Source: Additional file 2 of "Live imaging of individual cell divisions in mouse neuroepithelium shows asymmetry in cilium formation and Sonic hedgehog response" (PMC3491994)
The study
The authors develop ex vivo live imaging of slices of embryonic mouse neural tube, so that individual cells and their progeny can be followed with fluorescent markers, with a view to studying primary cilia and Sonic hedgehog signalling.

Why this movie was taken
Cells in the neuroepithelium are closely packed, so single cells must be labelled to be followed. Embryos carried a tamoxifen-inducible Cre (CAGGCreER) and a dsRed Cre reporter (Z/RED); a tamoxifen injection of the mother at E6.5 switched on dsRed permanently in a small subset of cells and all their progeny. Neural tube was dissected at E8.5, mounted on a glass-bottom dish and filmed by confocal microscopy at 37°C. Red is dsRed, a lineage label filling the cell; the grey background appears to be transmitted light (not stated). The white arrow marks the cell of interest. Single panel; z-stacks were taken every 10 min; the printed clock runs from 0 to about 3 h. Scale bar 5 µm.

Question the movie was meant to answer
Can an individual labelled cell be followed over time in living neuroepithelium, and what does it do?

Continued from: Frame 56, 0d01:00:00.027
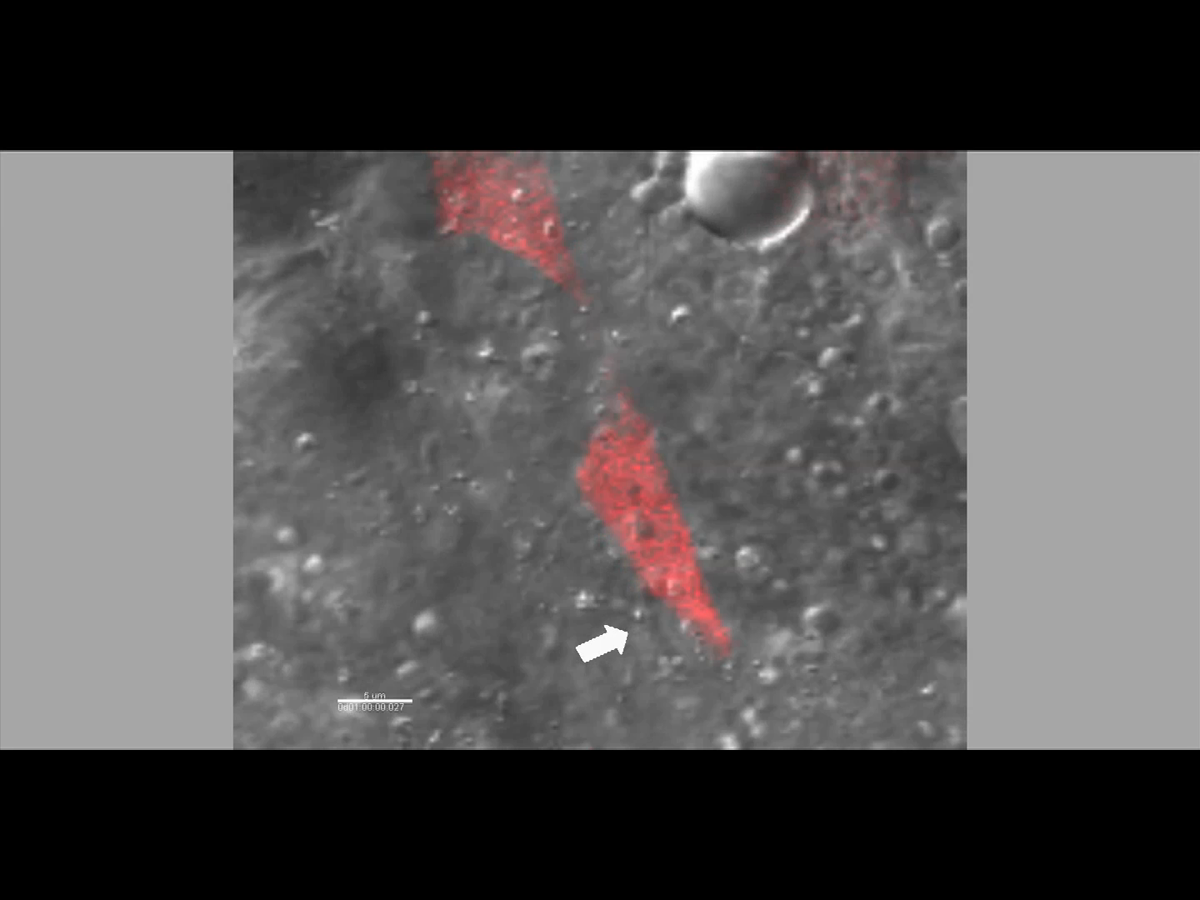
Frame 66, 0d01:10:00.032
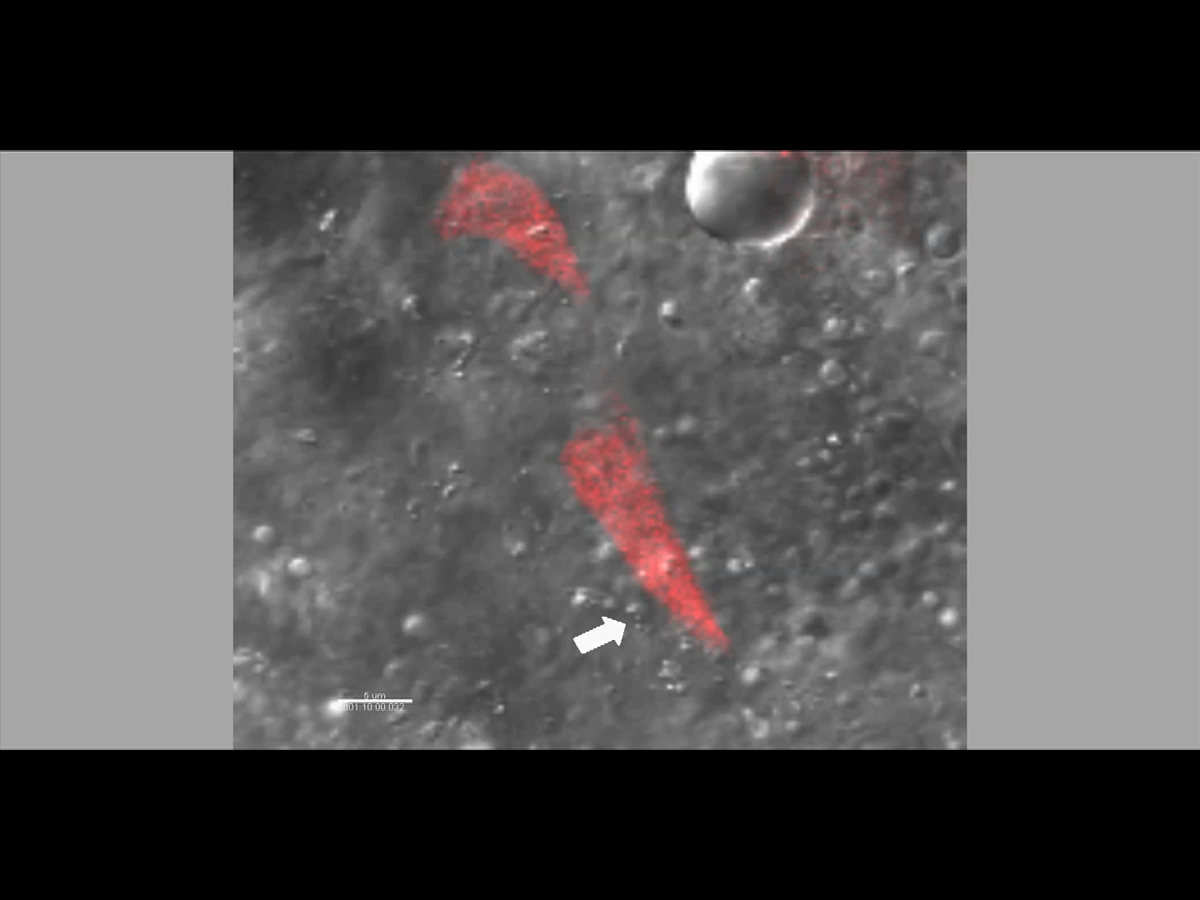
The marked progenitor is still an elongated, interphase-like column, with no rounding or second cell body that would signal division. Its neighbour-facing end is again blunt, about 5 µm wide, and the thin process there has shrunk to a faint dsRed wisp beside one corner, cutting the visible length to about 19 µm. The tapering tip has hardly moved, so the change is confined to one end.

Partial retraction of the process is possible. However, the labelled neighbour has changed as well: its tip is blunter, and its far side now ends in a rounded border inside the view. With the tissue texture also different, a new depth through tilted cells is the likelier cause, and the process may simply run out of plane.

The two mid-body spots that excluded dsRed are no longer distinct, which fits small vesicles that moved or left the plane. The cell's middle is slimmer, while dsRed in the tapering half is as bright as before, so nothing here indicates cytoplasm or a nucleus moving toward that end.

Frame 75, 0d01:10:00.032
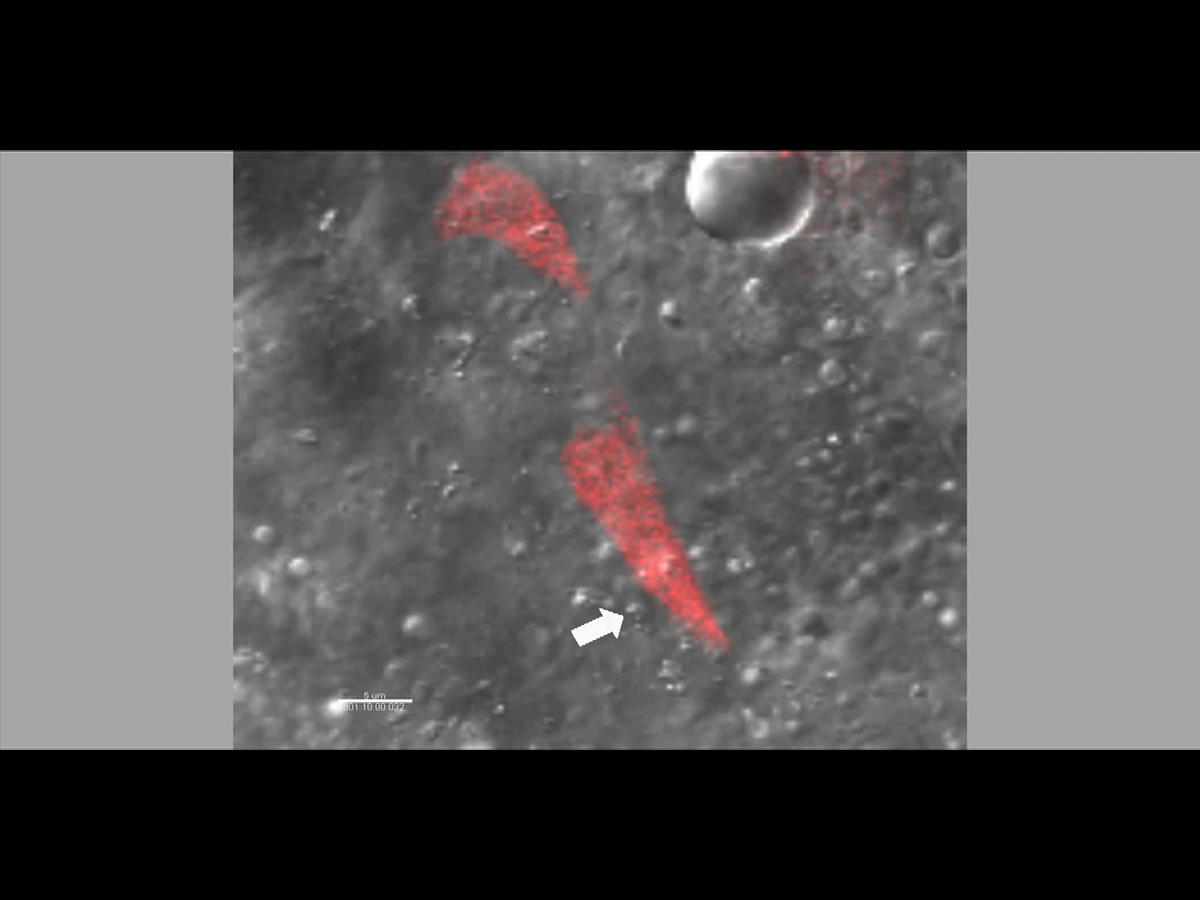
The marked progenitor has not changed, because no biological time has passed: the clock still reads 1 h 10 min, and the dsRed outlines of both labelled cells and the surrounding tissue are the same. The cell therefore remains an elongated, interphase-like column with a blunt neighbour-facing end, a faint wisp beside it and a tapering opposite tip. Nothing here separates retraction of the process from its leaving the imaged depth.

Only the authors' arrow has crept slightly, probably to keep pace with the cell's position. My earlier guess that its movement flagged a coming event at the tapering end now looks wrong, since the changes after 30 minutes were mostly in the neighbour-facing half.

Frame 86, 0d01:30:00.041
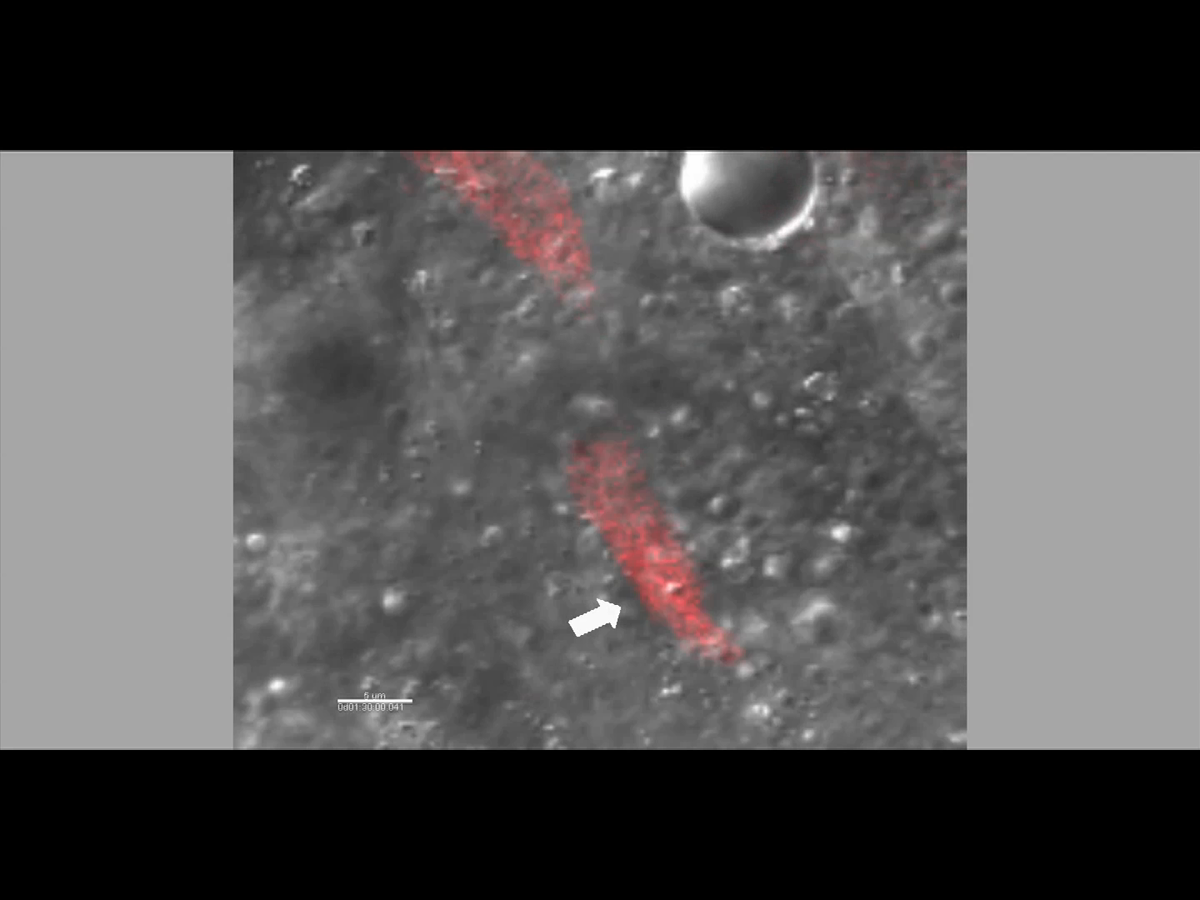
The marked progenitor is still an elongated, interphase-like column, but over these 20 minutes it has changed from a wedge to a more even rod. Its neighbour-facing end has narrowed to about 4 µm and dimmed, while the opposite half has thickened slightly and holds the stronger dsRed signal. Nucleus and cytoplasm moving toward that half would produce this, as in interkinetic nuclear migration, but so would a new optical section through a tilted cell.

The labelled neighbour favours the section: it now runs as a column out of view, so the rounded border I described at 1 h 10 min was probably not its true end. The surrounding texture has also changed.

The marked cell's faint wisp has gone, leaving about 17 µm visible. The main body has hardly shortened, so this is loss of the process from view or its retraction, not whole-cell contraction. The cell shows no mitotic rounding, and remains traceable after 90 minutes.

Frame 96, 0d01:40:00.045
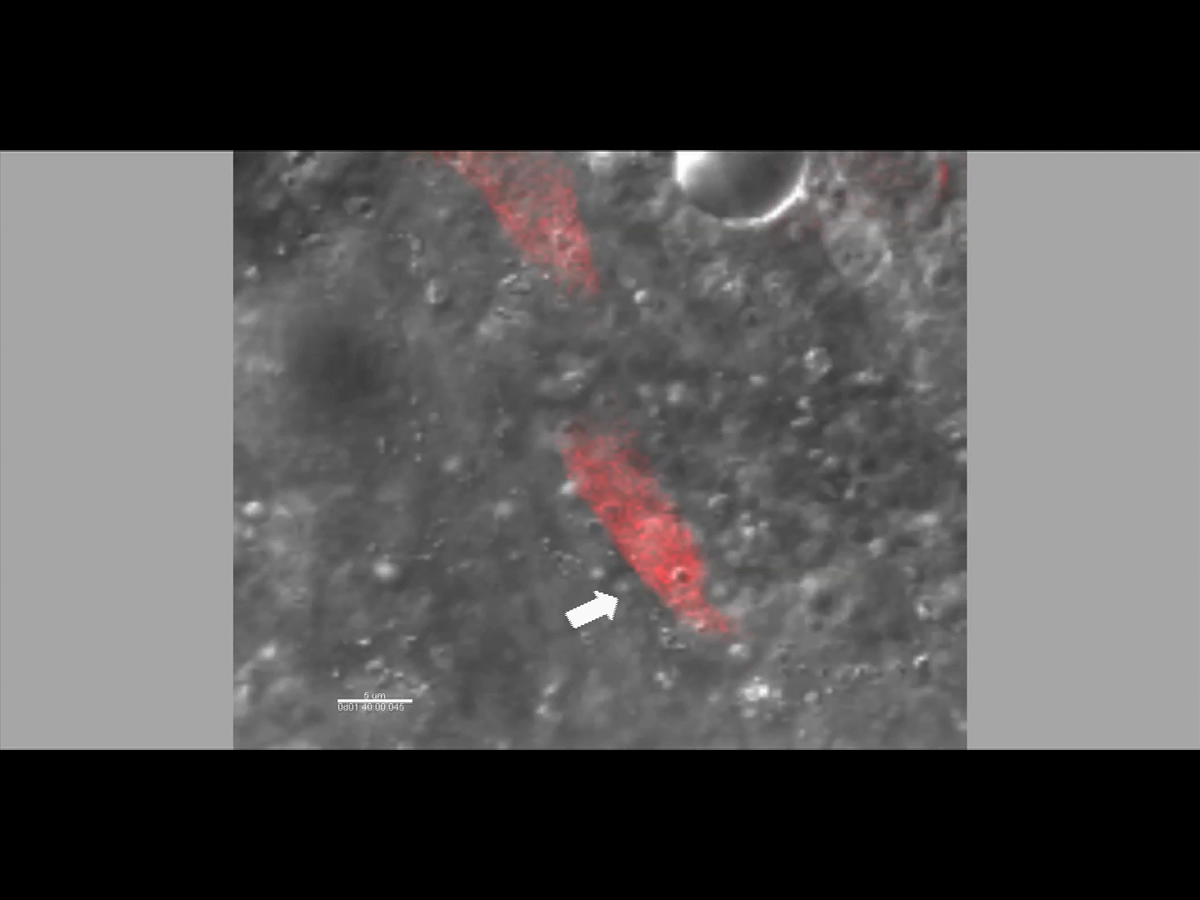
The marked progenitor has gone from an even rod back to a spindle, with no sign of entering mitosis. Most of its body is about half a micrometre wider than ten minutes ago, reaching nearly 5 µm, and dsRed is brighter in both halves; at the end away from its labelled neighbour it narrows abruptly into a short, thin tip. A nucleus arriving in one half would be expected to widen that half selectively. Widening and brightening along the cell are better explained by a more central optical section, so this does not strengthen the previous note's suggestion of movement toward the tapering half.

The tip lies about 2 µm closer to the neighbour, but the surrounding tissue moved nearly as far the same way, so drift explains most of this. Visible length is still about 17 µm, which argues against the shortening expected with mitotic rounding.

A ring about 1 µm across near the tapering end, close to an earlier refractile spot, is probably the same vesicle; it is too small for a nucleus.

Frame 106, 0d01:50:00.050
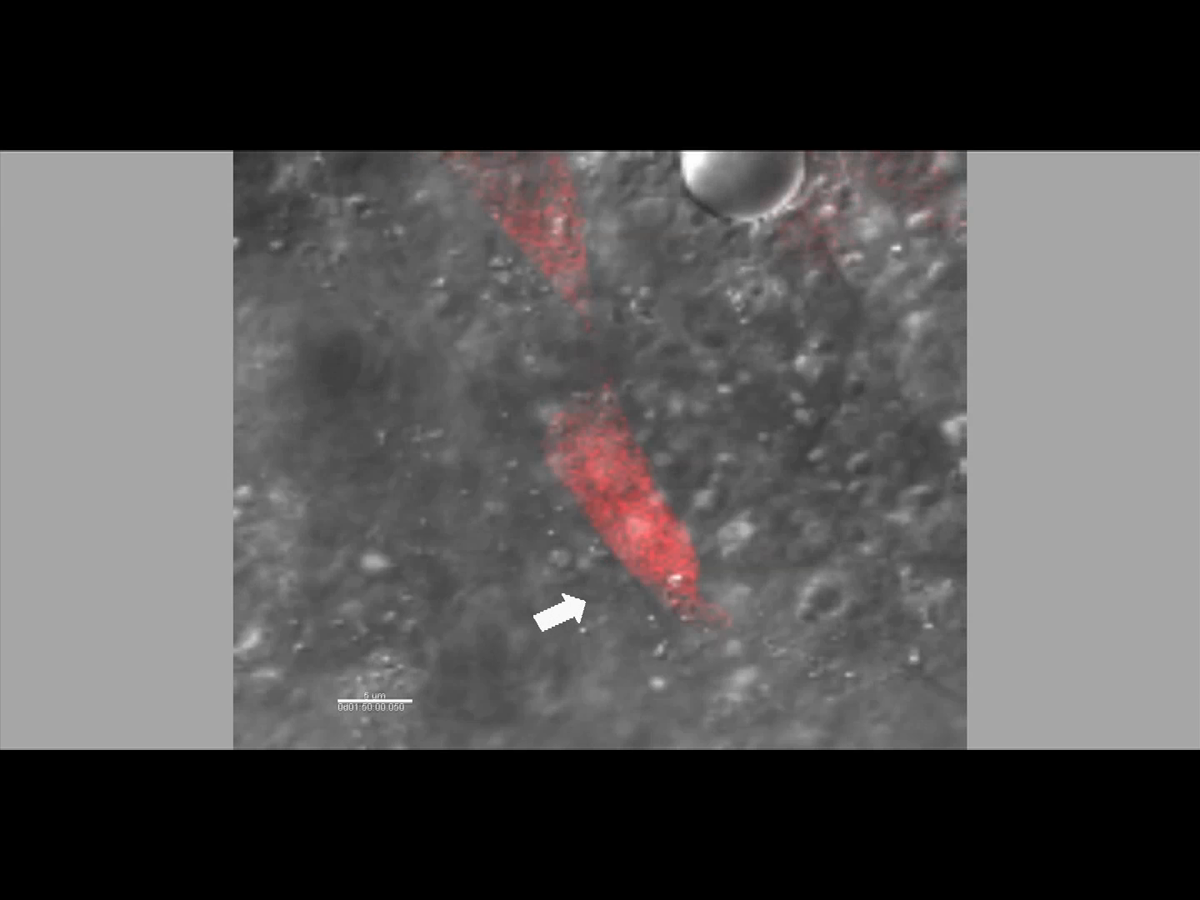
The marked progenitor keeps an elongated, interphase-like form, and its widest part now lies in the neighbour-facing half, which has broadened to more than 5 µm and regained dsRed. The opposite tip has become thin and faint beyond an abrupt shoulder. The nucleus and cytoplasm could be shifting toward the broad half, but the rest of the body has widened too, so a deeper or more central cut through a tilted column is a simpler explanation, and the surrounding texture has changed as well.

The fine neighbour-facing wisp is back in much the same place as at 1 h 10 min, so its earlier loss was probably departure from view rather than permanent retraction. The neighbour's tip also reaches farther toward it, narrowing the gap from roughly 8 to 3 µm. The tissue barely moved, so drift alone cannot explain this, yet no continuous dsRed bridge is visible.

Visible length, about 18 µm, gives no hint of mitotic rounding.

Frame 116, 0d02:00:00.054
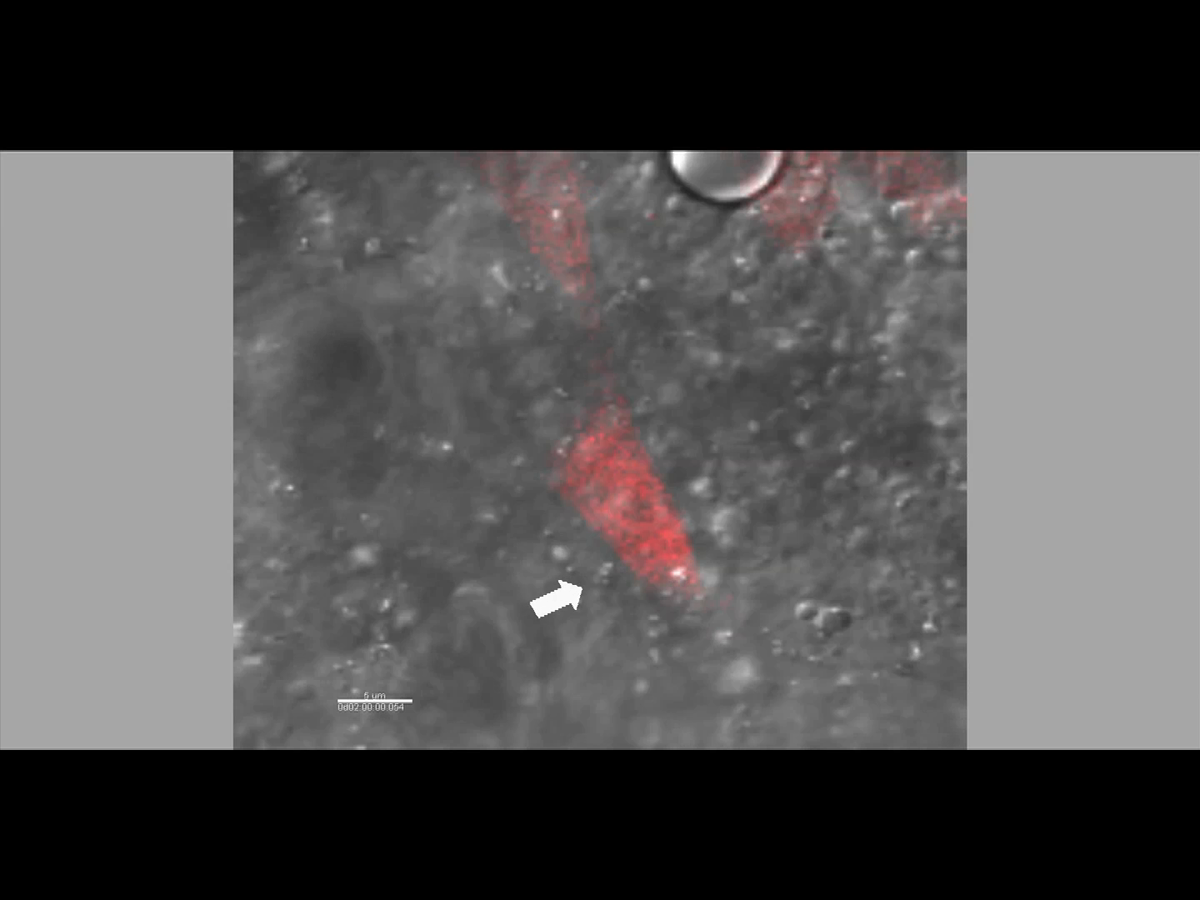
The marked progenitor is becoming more compact, but it is still a wedge and not a mitotic sphere. Its strongly labelled body has shortened to about 13–14 µm while staying about 5.5 µm across at the neighbour-facing end, and the thin process at the opposite tip has almost vanished. The refractile spot near that tip has barely moved, while the broad shoulder lies 1–2 µm closer to it, so some shortening of the body may be real. Early rounding before division could begin this way, probably through cortical actomyosin, but a tilted column at a new depth could too: other labelled cells have brightened and the tissue texture has changed.

Faint dsRed now dots the gap between the neighbour's tip and the marked cell's tapered shoulder. This revives the possibility, weakened at 1 h, that aligned processes meet or overlap there, or that the two bodies are joined. The sparse signal cannot establish cytoplasmic continuity, and no division has been seen.

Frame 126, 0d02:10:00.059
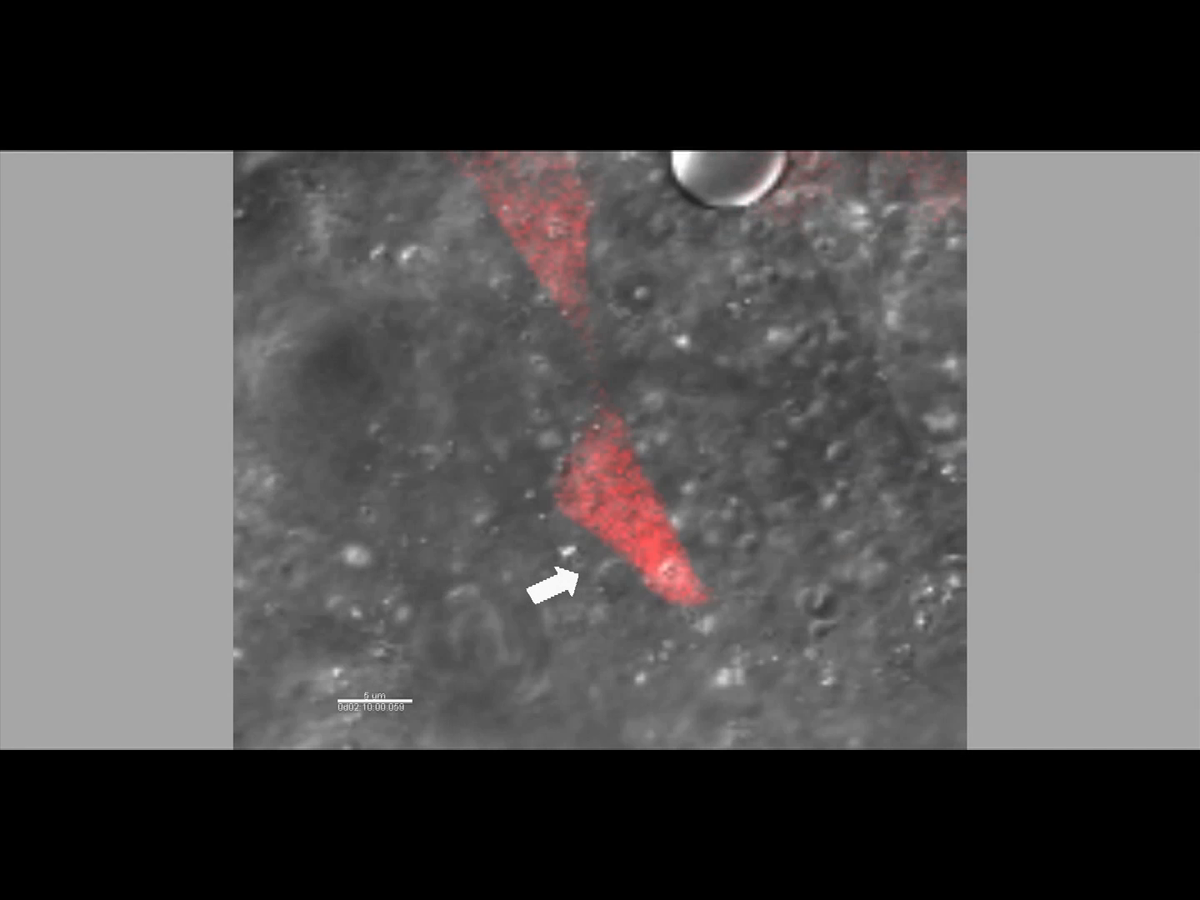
The marked progenitor did not carry its compaction on into mitotic rounding, and remains a strongly polarised, interphase-like wedge. Its body is again slightly longer, about 15 µm, and its far half has slimmed to a bright, blunt tip while the neighbour-facing shoulder stays nearly 6 µm wide. This weakens the previous note's suggestion of early rounding. The broad part could hold the nucleus, with cytoplasm filling the narrow half, but dsRed still shows no nuclear outline.

A roughly 1 µm ring has reappeared near the far tip, close to the earlier refractile spot, which supports one persistent vesicle seen at different depths.

The labelled neighbour is broader and brighter, while the labelled cells beside the droplet have faded. These opposite changes, with new tissue texture, favour a different optical section. The neighbour and marked cell now taper toward each other more clearly, with faint dsRed at both ends of a gap of only a few micrometres. Contact or overlap of their processes is plausible, but a continuous bridge is not resolved.

